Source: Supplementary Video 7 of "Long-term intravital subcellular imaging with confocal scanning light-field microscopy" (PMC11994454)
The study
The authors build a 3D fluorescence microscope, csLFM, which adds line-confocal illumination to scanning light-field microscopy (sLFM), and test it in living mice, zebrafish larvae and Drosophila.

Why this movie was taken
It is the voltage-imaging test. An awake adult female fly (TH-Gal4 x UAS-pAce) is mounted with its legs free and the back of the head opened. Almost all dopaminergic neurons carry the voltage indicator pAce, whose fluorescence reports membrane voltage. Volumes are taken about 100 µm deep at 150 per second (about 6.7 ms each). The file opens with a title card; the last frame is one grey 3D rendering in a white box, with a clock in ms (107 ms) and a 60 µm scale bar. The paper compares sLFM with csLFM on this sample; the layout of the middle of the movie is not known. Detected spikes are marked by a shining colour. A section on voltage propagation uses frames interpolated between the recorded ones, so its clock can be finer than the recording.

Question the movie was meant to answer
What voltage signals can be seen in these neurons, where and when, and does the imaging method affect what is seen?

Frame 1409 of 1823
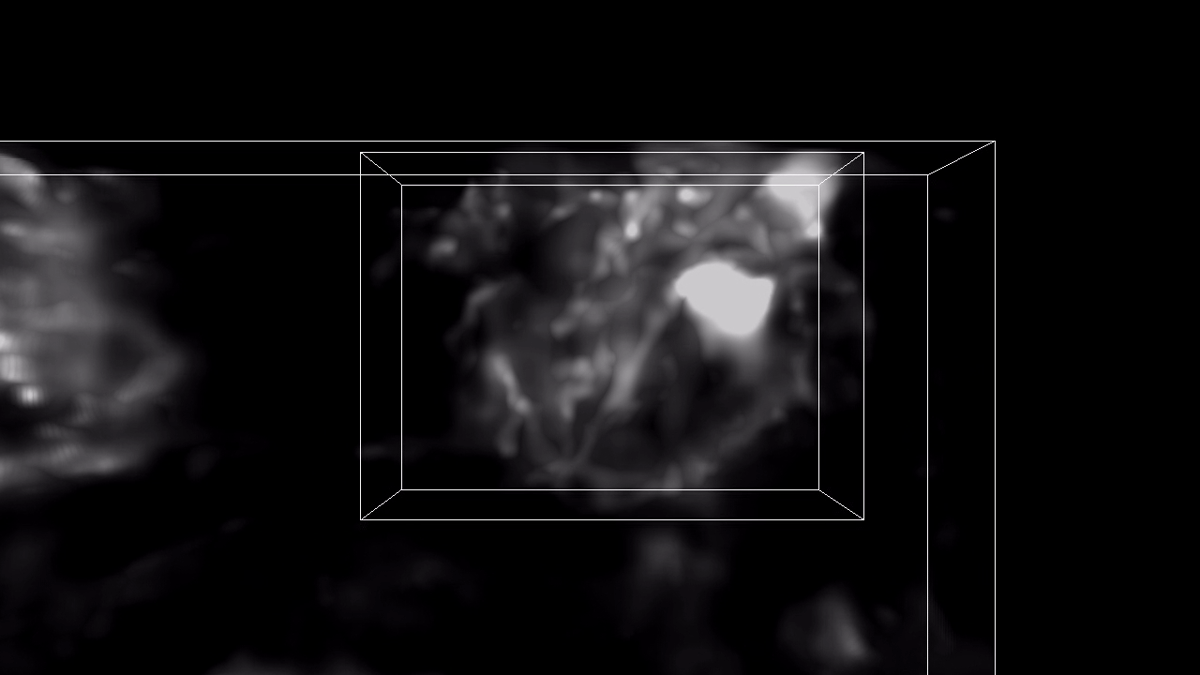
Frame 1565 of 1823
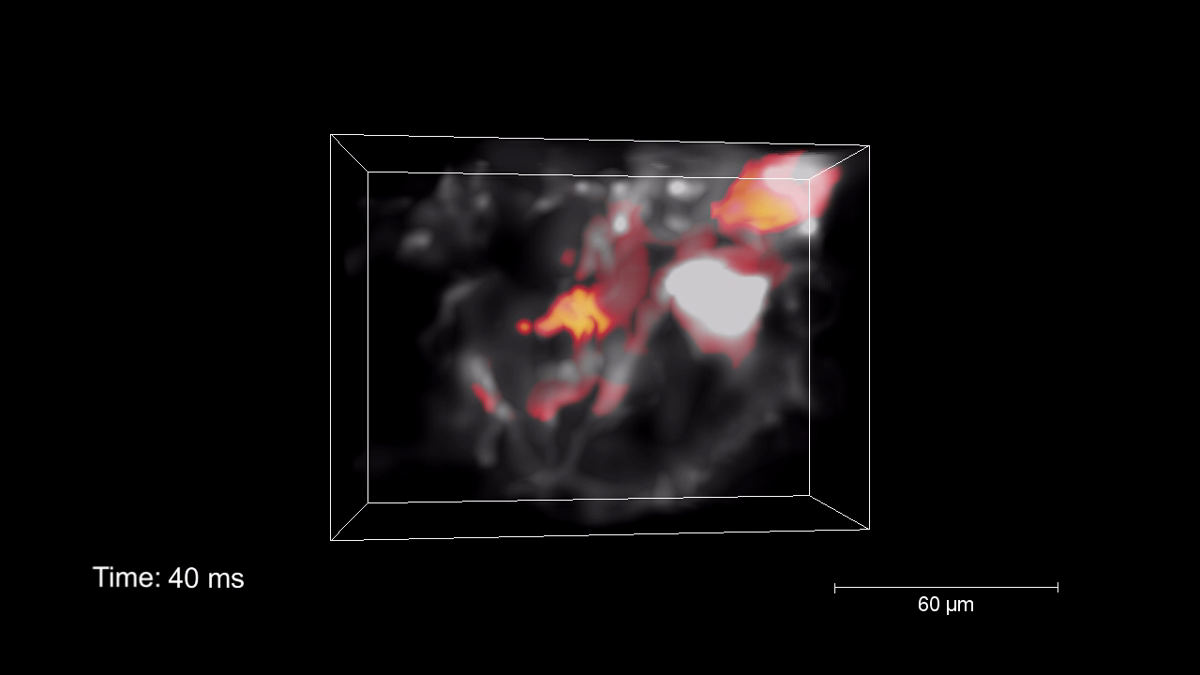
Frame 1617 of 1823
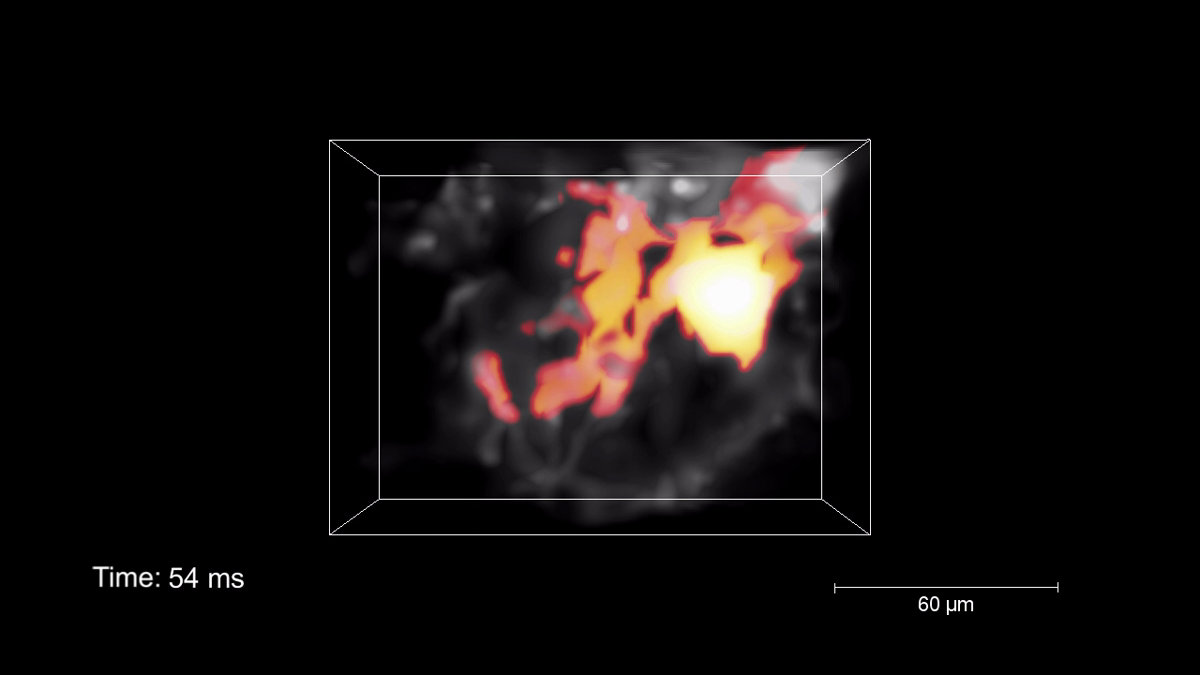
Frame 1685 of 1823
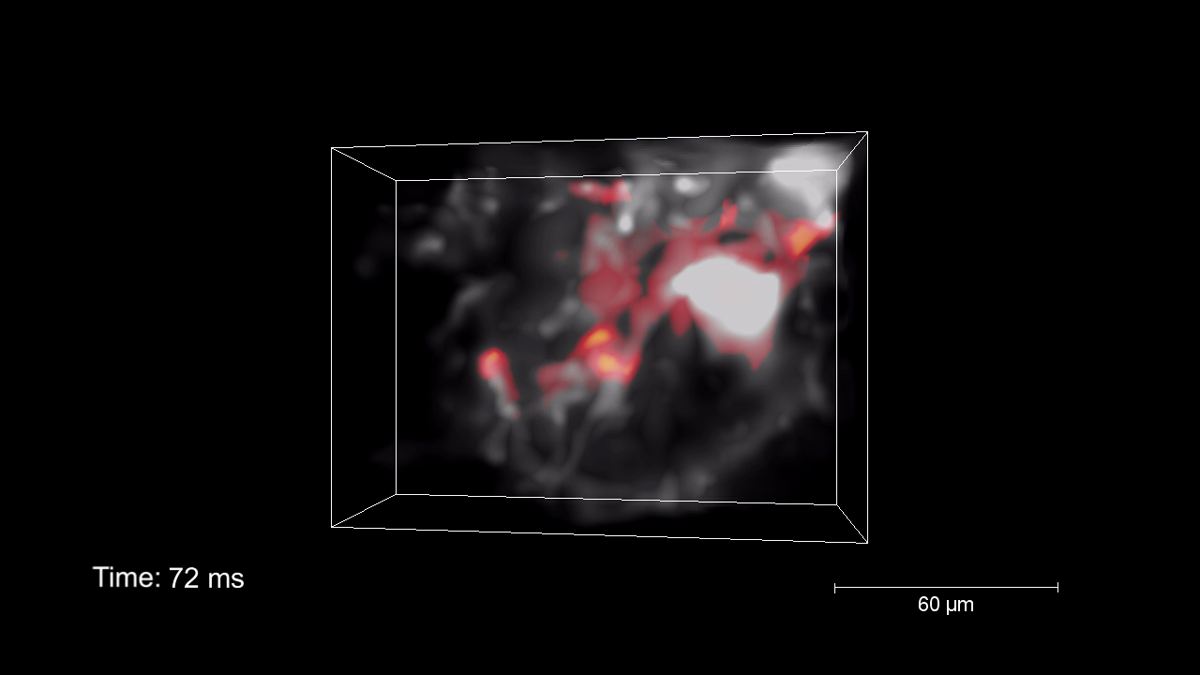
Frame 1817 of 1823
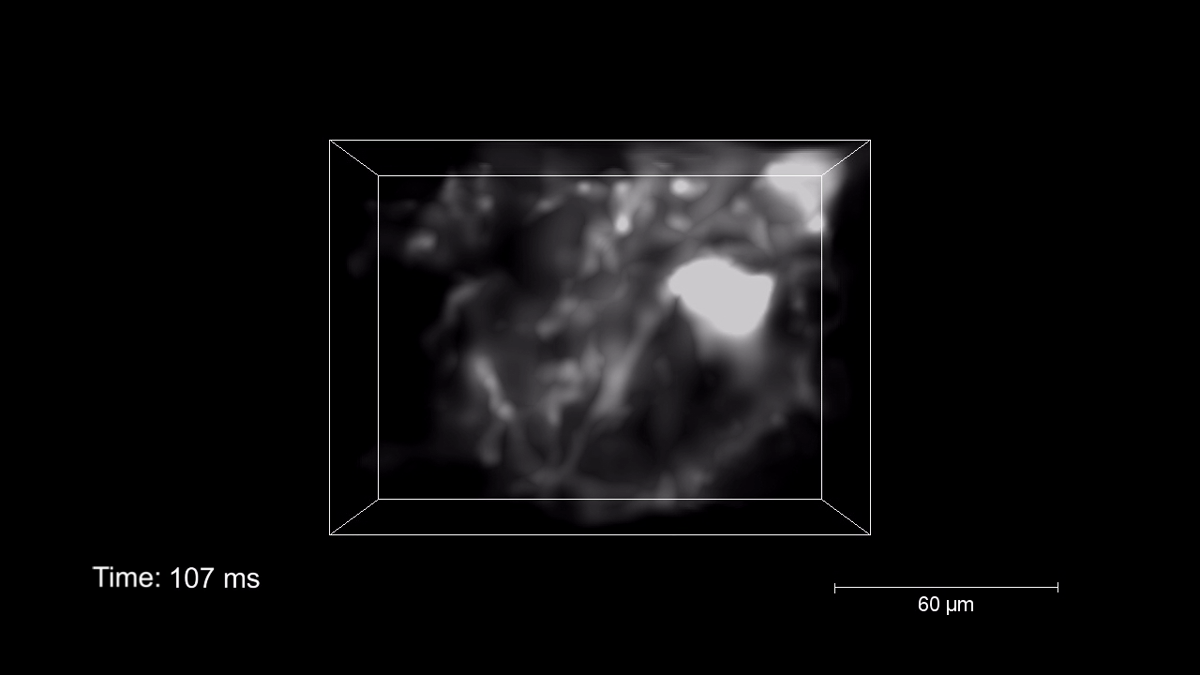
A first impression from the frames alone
Depolarization changes place within one territory over about 70 ms: first sites fade while the mass rises. Seen: at 24 ms a small neurite site is marked, with only a trace at the outer corner. By 38-40 ms both are strong and the mass has only a partial rim. At 52-54 ms the mass interior is strongest while the first neurite site and most of the corner have faded. By 72 ms the mass interior is unmarked, and by 93 ms nothing is. Known: an axonal spike would cross this territory in under about a millisecond, so one travelling spike does not fit. Inference: different cells or compartments fire in turn, by synaptic relay, staggered bursts or slow depolarization. A single shared rise crossing threshold at different times is disfavoured because early sites fall as the late one grows. Only about ten recorded volumes cover the event, and this is one selected event.

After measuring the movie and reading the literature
Patches of fly dopamine neurons light up sequentially
In one processed, interpolated clip of fly dopamine neurons, two small patches light up before the main bright mass and three small ones a little after it, but about two-thirds of the coloured area lights together with the mass, every patch follows almost the same pulse shape, and whether the order repeats could not be decided.

The zoomed clip shows one bout of activity in one hemisphere of an awake fly whose dopaminergic neurons carry a voltage indicator. Colour appears at 17 ms and is gone by 88 ms, only ten or eleven recorded volumes. A small midline-side neurite patch lights first, the outer corner next, then the compact mass; the first patch fades while the mass brightens. That part of the observation is seen.

Two points narrow it. First, most of the territory does not take turns. By pulse midpoint, 1269 of 1966 strong patches (65%) light at 52-60 ms with the mass; 163 are clearly early and 271 late. The corner is still bright at 52 ms. Second, median pulse width is 26-28 ms and median rise 7-8 ms in every timing class, with broader pulses where patches overlap in projection.

The first reader was right that one shared rise crossing a threshold is a poor fit: the midpoints differ, and stay the same at 20, 50 and 80% of peak. A single axonal spike is also unlikely, since the same group saw a 2 ms delay and 5 ms spikes in one sparsely labelled neuron.

Relay or ordered firing is untested. In the overview the sites are co-active beyond chance: the first neurite coincides with an active mass in 11 of 14 frames, 5.0 expected. I had thought the overlap might be chance and dropped that. The order is undecided. By first-neurite bouts, the neurite peaks first in 4 of 9, the mass in 1, neither in 4. By the larger neurite area it is 5 neurite first, 7 mass first, 13 together. Lag tests find no lead, but a matched control shows they could miss an 18 ms one.

Processing also matters. The paper denoises, subtracts a median baseline, thresholds at 2% and interpolates with a quadratic spline. Its predecessor built the equivalent video from a peak-time map of threshold crossings; if that was done here, the common pulse is drawn, not measured (inference). A spline alone makes a one-volume spike about 7 ms wide, so something longer, biological or computational, lies behind 27 ms. Movement cannot be checked: the grey layer looks static and there is no reference channel.

The paper labels this a propagation video but never reports the order; Fig. 6h,i shows two ROIs and compressed traces. What is left as new is one event with staggered patches. Raw 150 Hz traces aligned over many bouts would decide.

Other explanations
1. Lags made by the analysis or rendering (25%). The same group's VsLFM paper made its sub-frame video from a peak-time map: Gaussian smoothing, denoising, spline, threshold crossing on the rising edge of a single peak (PMC10172145). If csLFM did the same, pulses are drawn and lags are noisy crossing times. FOR: uniform pulses; weak events and downward noise excursions in Fig. 6i. AGAINST: csLFM Methods name only the spline; amplitudes differ between patches.

2. Real repeatable relay or dendritic spread (10%). FOR: midpoint lags of 10-18 ms exceed one volume; neurite first in 4 of 9 first-neurite bouts against 1. AGAINST: larger neurite area 5 first against 7 after; lag asymmetry near zero, though weakly powered.

3. Brain movement or pulsation (10%). FOR: both sides correlate (r about 0.56), the midline structure lights in the same bouts, the mass rim is often coloured. The grey layer looks static, so movement cannot be seen. AGAINST: M16 muscle removed and proboscis glued; the rim is partly display saturation. Not excluded.

4. One travelling axonal spike (under 3%): same group measured a 2 ms delay and 5 ms spike width. Exposure of 5.65 ms means line-scan skew cannot give 18 ms.

5. One shared rise crossing unequal thresholds (under 3%): midpoints differ at 20, 50 and 80% of peak.

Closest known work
Nearest: PMC10172145 (VsLFM, opened). Same group, same pAce indicator, PPL1 dopaminergic neurons about 100 um deep. It reports 3D spread of an action potential in one sparsely labelled neuron: peak-time map over 2.4 ms, 2 ms delay between two regions, spike width about 5 ms at 500 volumes/s. Same: a sub-frame propagation video. Differs: sparse labelling, faster sampling, delays about ten times shorter. Left as new: only that, in 1 event in a densely labelled fly, displayed patches are staggered by about 25 ms.
PMC11525173 (opened by keyword): 1 kHz voltage imaging, five PPL1 types with variable spontaneous spike and burst rates; passages read do not give this sequence.
PMC6395010 (opened by keyword): light-field calcium imaging of TH-Gal4 flies with separate dopaminergic components, most locked to walking, and pan-neuronal ArcLight voltage; no such sequence in the passages read.
Seven searches returned no tens-of-ms ordered sequence across TH-Gal4 neurons; many relevant papers lie outside this search.

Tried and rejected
- Chance coincidence of independent sites: rejected by circular shift (first neurite 11 of 14 frames with mass, 5.0 expected, p = 0.003).
- Unequal thresholds: rejected, midpoints agree at 20, 50 and 80%.
- Travelling wave: the midpoint map shows patches with one dominant synchronous block, not a gradient from the first site.
- Consistent lead in the overview: none detected for first neurite, trunk or corner against mass (asymmetry 0.03, 0.01, 0.08, all CIs span zero). Control: at matched correlation (0.20) a lead of 0.35 kept frames gives 0.12 (-0.06 to 0.31), so this null is uninformative if the printed clock (52 ms per kept frame) is right. If one movie frame is one volume (27 ms), a 0.7-frame lead gives 0.23 (0.07 to 0.40) at r 0.14, and the measured CI (-0.10 to 0.17) still overlaps it. So absence of a lead is not shown.
- First overview ROIs were misplaced (bottom all zero) and redone.
- Mass trailing the left territory (asymmetry -0.19, CI -0.32 to -0.04) and larger neurite area trailing the midline structure (-0.14, CI -0.27 to -0.003): two of ten pairs, not corrected for multiple tests, not pursued.
- Mass autocorrelation trough at lag 3, small rise at lag 7 (0.15): too weak to claim a rhythm.

